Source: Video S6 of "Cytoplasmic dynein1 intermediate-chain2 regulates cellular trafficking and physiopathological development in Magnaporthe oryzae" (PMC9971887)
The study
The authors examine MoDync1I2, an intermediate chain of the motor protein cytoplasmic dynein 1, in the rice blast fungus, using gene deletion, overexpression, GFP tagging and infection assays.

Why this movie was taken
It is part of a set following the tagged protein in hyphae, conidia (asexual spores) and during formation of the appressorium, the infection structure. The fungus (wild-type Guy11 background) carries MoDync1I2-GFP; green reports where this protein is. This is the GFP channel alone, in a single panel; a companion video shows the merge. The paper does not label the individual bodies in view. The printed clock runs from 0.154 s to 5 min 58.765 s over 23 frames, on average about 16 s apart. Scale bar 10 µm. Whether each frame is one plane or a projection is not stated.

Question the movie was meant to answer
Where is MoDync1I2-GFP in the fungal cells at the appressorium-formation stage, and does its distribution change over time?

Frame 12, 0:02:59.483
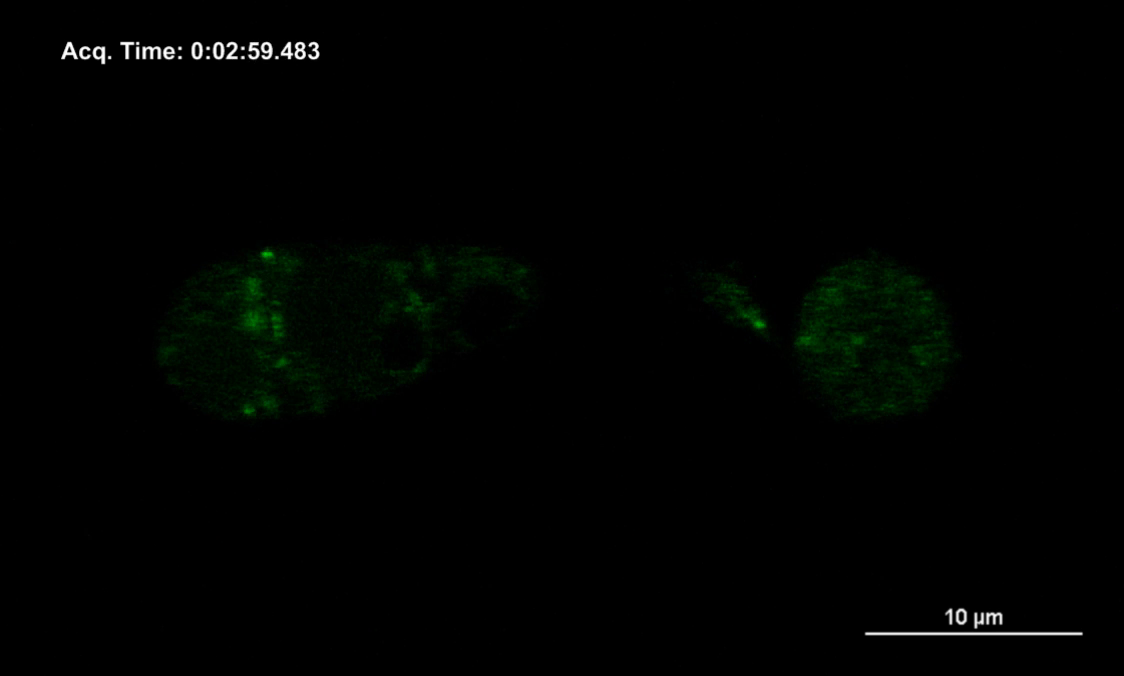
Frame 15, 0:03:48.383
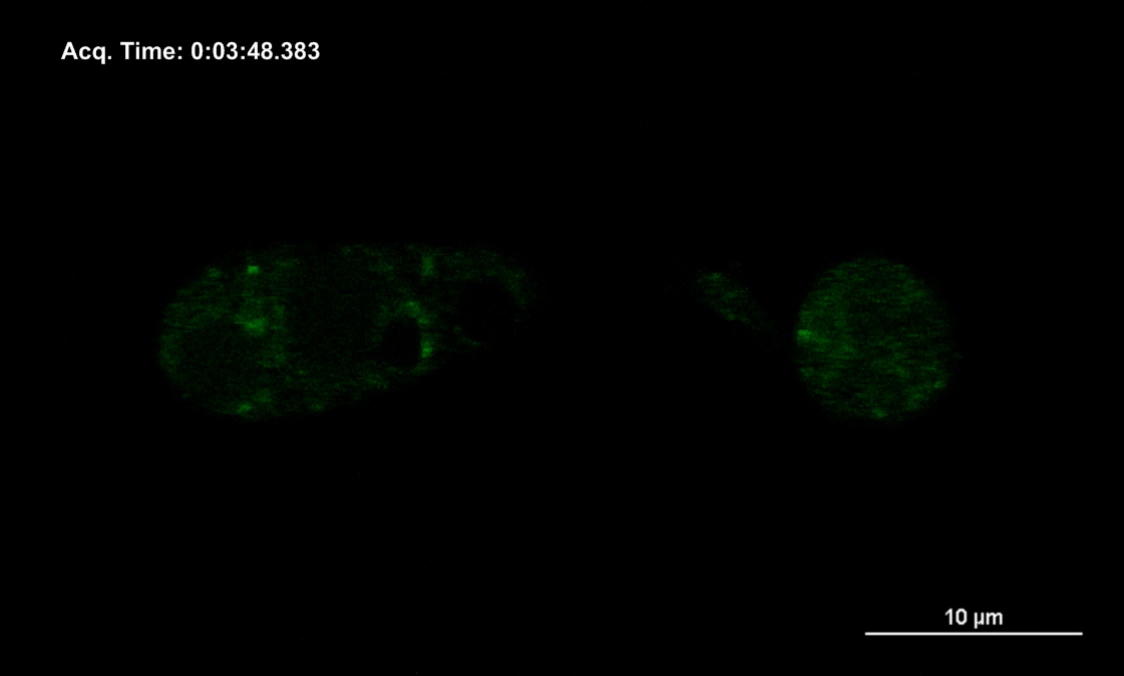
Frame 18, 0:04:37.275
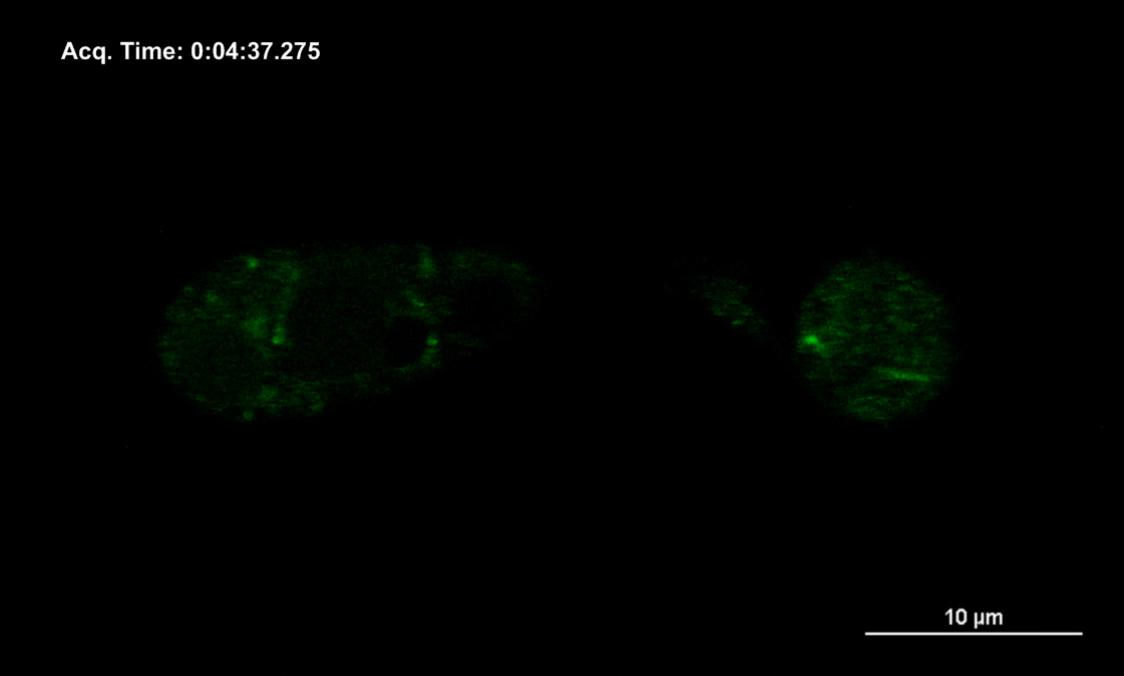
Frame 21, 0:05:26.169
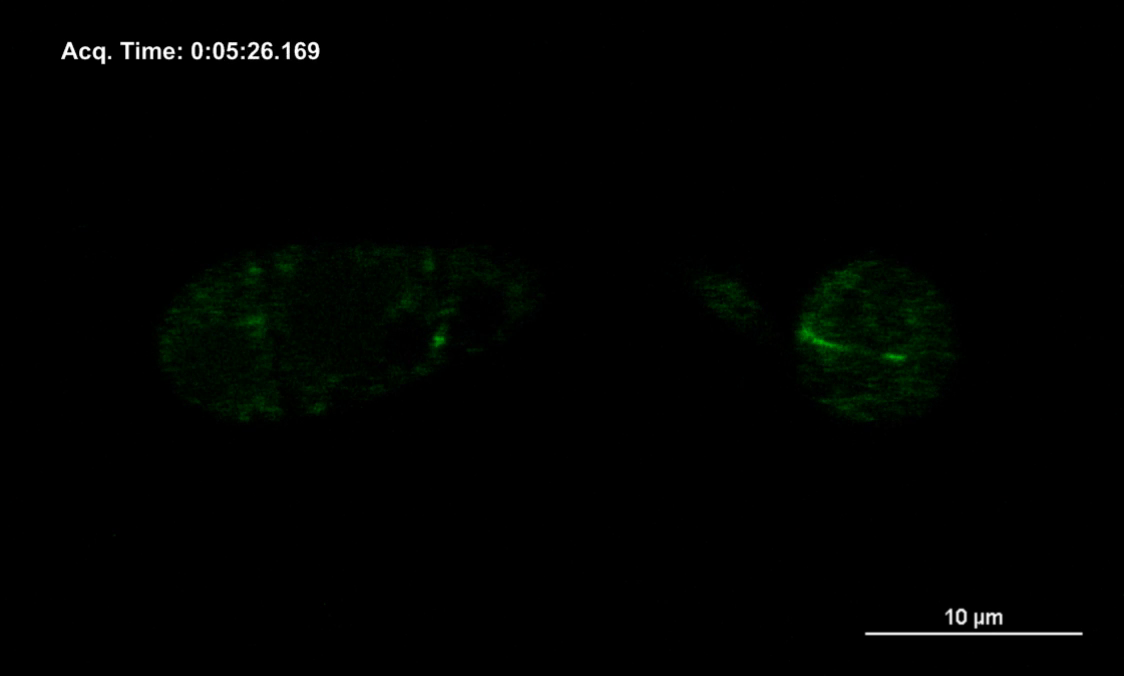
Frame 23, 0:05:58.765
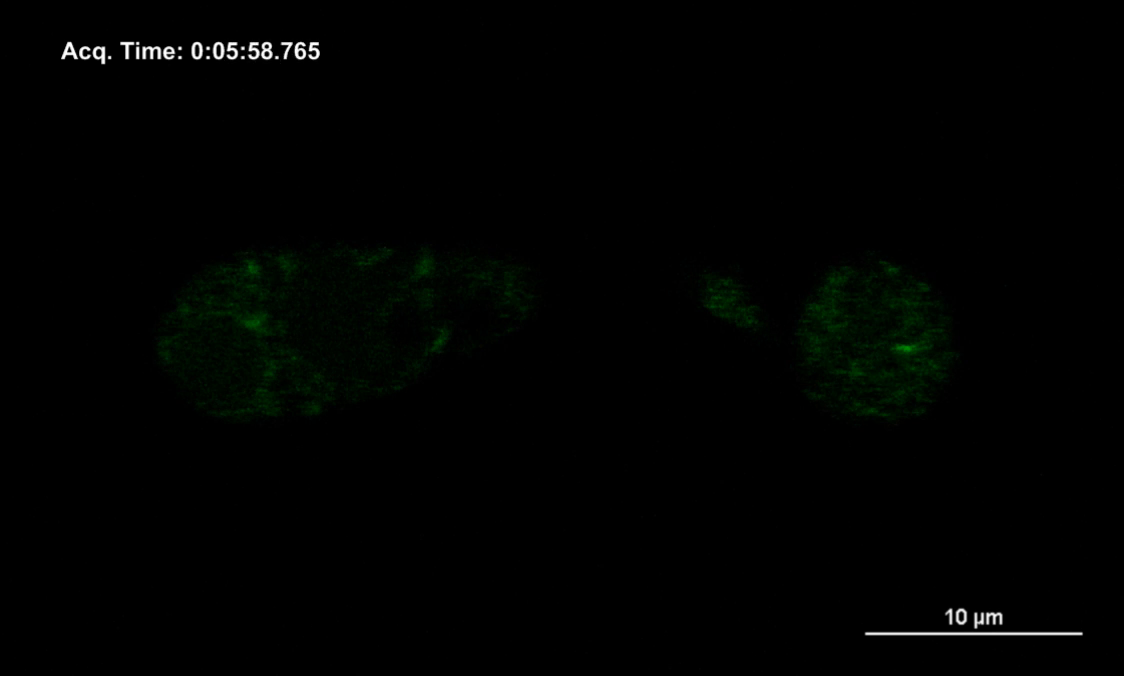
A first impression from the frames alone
The dynein-decorated track appears to form from two ends and swing about its fixed neck end. Seen: a far-side spot lengthens into a streak (frames 16-18). The neck-facing site then grows a tail, the two nearly join at frame 21, and a line remains at 22. The neck end stays near one place, while by eye the far spot or streak shifts roughly 1 µm sideways across the cell rather than along the track. The track also runs roughly onward from the germ-tube axis. Known: microtubules in rice blast appressoria are dynamic and curved, and cortical dynein pulls on and swings microtubules in other fungi. Inference: MoDync1I2 may decorate one microtubule or bundle anchored at the neck, so the motor could be repositioning a track as well as loading onto it. The notes described inward spread but not pivoting.

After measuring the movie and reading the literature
Dynein line in an infection cell shifts sideways
In one rice blast infection cell, a dynein-tagged streak drifts about 1.4 micrometres sideways and briefly lines up with a bright spot at the cell's neck, but its pieces do not turn as a straight swinging rod's would, and the film is too slow, with no microtubule marker, to show that one filament moved.

This is one event in one cell. Three tests the idea needs cannot be run on these files: a tubulin channel, faster or 3D imaging, and removal of dynein or microtubules. A fourth, whether the pieces turn like a straight swinging rod, was run and came out against the idea.

The rice blast infection cell carries a dynein subunit fused to GFP. Late in the movie a far-side spot becomes a streak, a neck site grows a tail, and the two nearly meet. The first reader proposed a microtubule forming from both ends and swinging about a fixed neck anchor.

The movement is real. The streak goes from 1.8 to 0.4 µm off the midline over frames 16-23, about 1.4 µm sideways, while varying by about 0.9 µm along the cell. The cell moves no more than about 0.2 µm and nothing is saturated.

The stronger wording fails. The neck-to-spot bearing falls from 24 to 6 degrees. I placed synthetic rods at that bearing, with the same smear, into earlier frames: they read 17, 7, 8, 10 and 3 degrees, against 8, -11, 3, 6 and 0 for the real far piece, which is flatter in 5 of 5 frames. The control also showed that my method flattens angles, so I withdraw the claim that the neck tail turns the other way; in frame 18 it fits the bearing and in frame 21 it is steeper. A bent, flexing filament therefore remains possible. The gap between the pieces stays dark until frame 21 and is marginal in 22, and a comparison with random lines gave no support. The neck spot wanders about 0.7 µm during the event and fades.

In the one conidium filmed, lines leave fixed sites on the septa and their fitted direction scatters by about 8 degrees, though only 10-11 of 23 frames gave usable fits. So lines of changing direction from a fixed site are not peculiar to this event. No second appressorium movie exists.

The likeliest reading is that dynein lights up curved microtubule-like tracks that shift or are replaced between frames 16 s apart. One track or several, focus change, and cause all remain open.

The paper reports dynein at microtubule plus ends; its appressorium still, Figure 2C, shows puncta and no time course. The nearest paper I opened shows curved, dynamic microtubules in this cell type; pivoting is measured in yeast. What is left as new is a single sideways-shifting dynein line, of modest interest.

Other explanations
1. One straight filament anchored at the neck and swung by dynein (first reader): about 5%; a bent or flexing filament with the same anchor and motor: about 5%. For: bearing falls without reversal. Against the straight form: far piece too flat in 5 of 5 frames. Against both: neck spot wanders and fades. Motor role untested.
2. Separate structures crossing focus, or a filament seen through slow z change: about 20%. For: gap dark until f21; plane or projection not stated; DIC sharpness falls slightly. Against: no abrupt DIC jump. Not excluded.
3. Passive carriage by moving cytoplasm or an organelle: about 10% as the sole cause. For: DIC granules rearrange. Against: tracking of the smooth or dark region was inconsistent, so neither supported nor refuted.
4. Imaging artefact: under 5%. Against; f18 and f21 lines exceed the smear. Smear does bias short-streak angles, which the synthetic control includes.

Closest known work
Nearest opened: PMC10932144, tubulin in M. oryzae appressoria: curved, net-like, dynamic microtubules imaged in a middle slice, with growth, shrinkage, branching and bundling. Same: cell type, curved dynamic tracks. Differs: no dynein tag; passages read describe no sideways shift. Left as new: one dynein-tagged line shifting about 1.4 µm sideways in one appressorium.
PMC3983083 (opened): budding-yeast astral microtubules pivot about the spindle pole, randomly, largely Kar9/myosin driven with a smaller dynein part; daughter-pole wild-type D 27.3 deg2/s for 0.75-1.25 µm microtubules. Here 18 degrees in 114 s would be about 1.4 deg2/s over a longer chord, so lengths are not matched.
PMC6080947 (not opened, abstract opening only): yeast cortical dynein slides microtubules.
PMC10823093 (not opened, abstract only): septal pores as microtubule organising centres in Aspergillus nidulans.

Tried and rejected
Straight pivot: synthetic rods turned to the bearing read steeper than the far piece in 5 of 5 frames. My earlier statement that the neck tail turns the opposite way is withdrawn: the control shows angle compression, and f18 alone fits the bearing. Joining from two ends: only f21 clear, f22 marginal. Random-chord null: not significant in any frame (22-92% of random chords score as high), because they cross other bright features; this does not support a line. Organelle push: inconsistent tracking, no conclusion. Conidium angles: noisy; only frames with z of at least 4 used. Cell drift: rejected. Searches found no closer paper; weak evidence of absence.

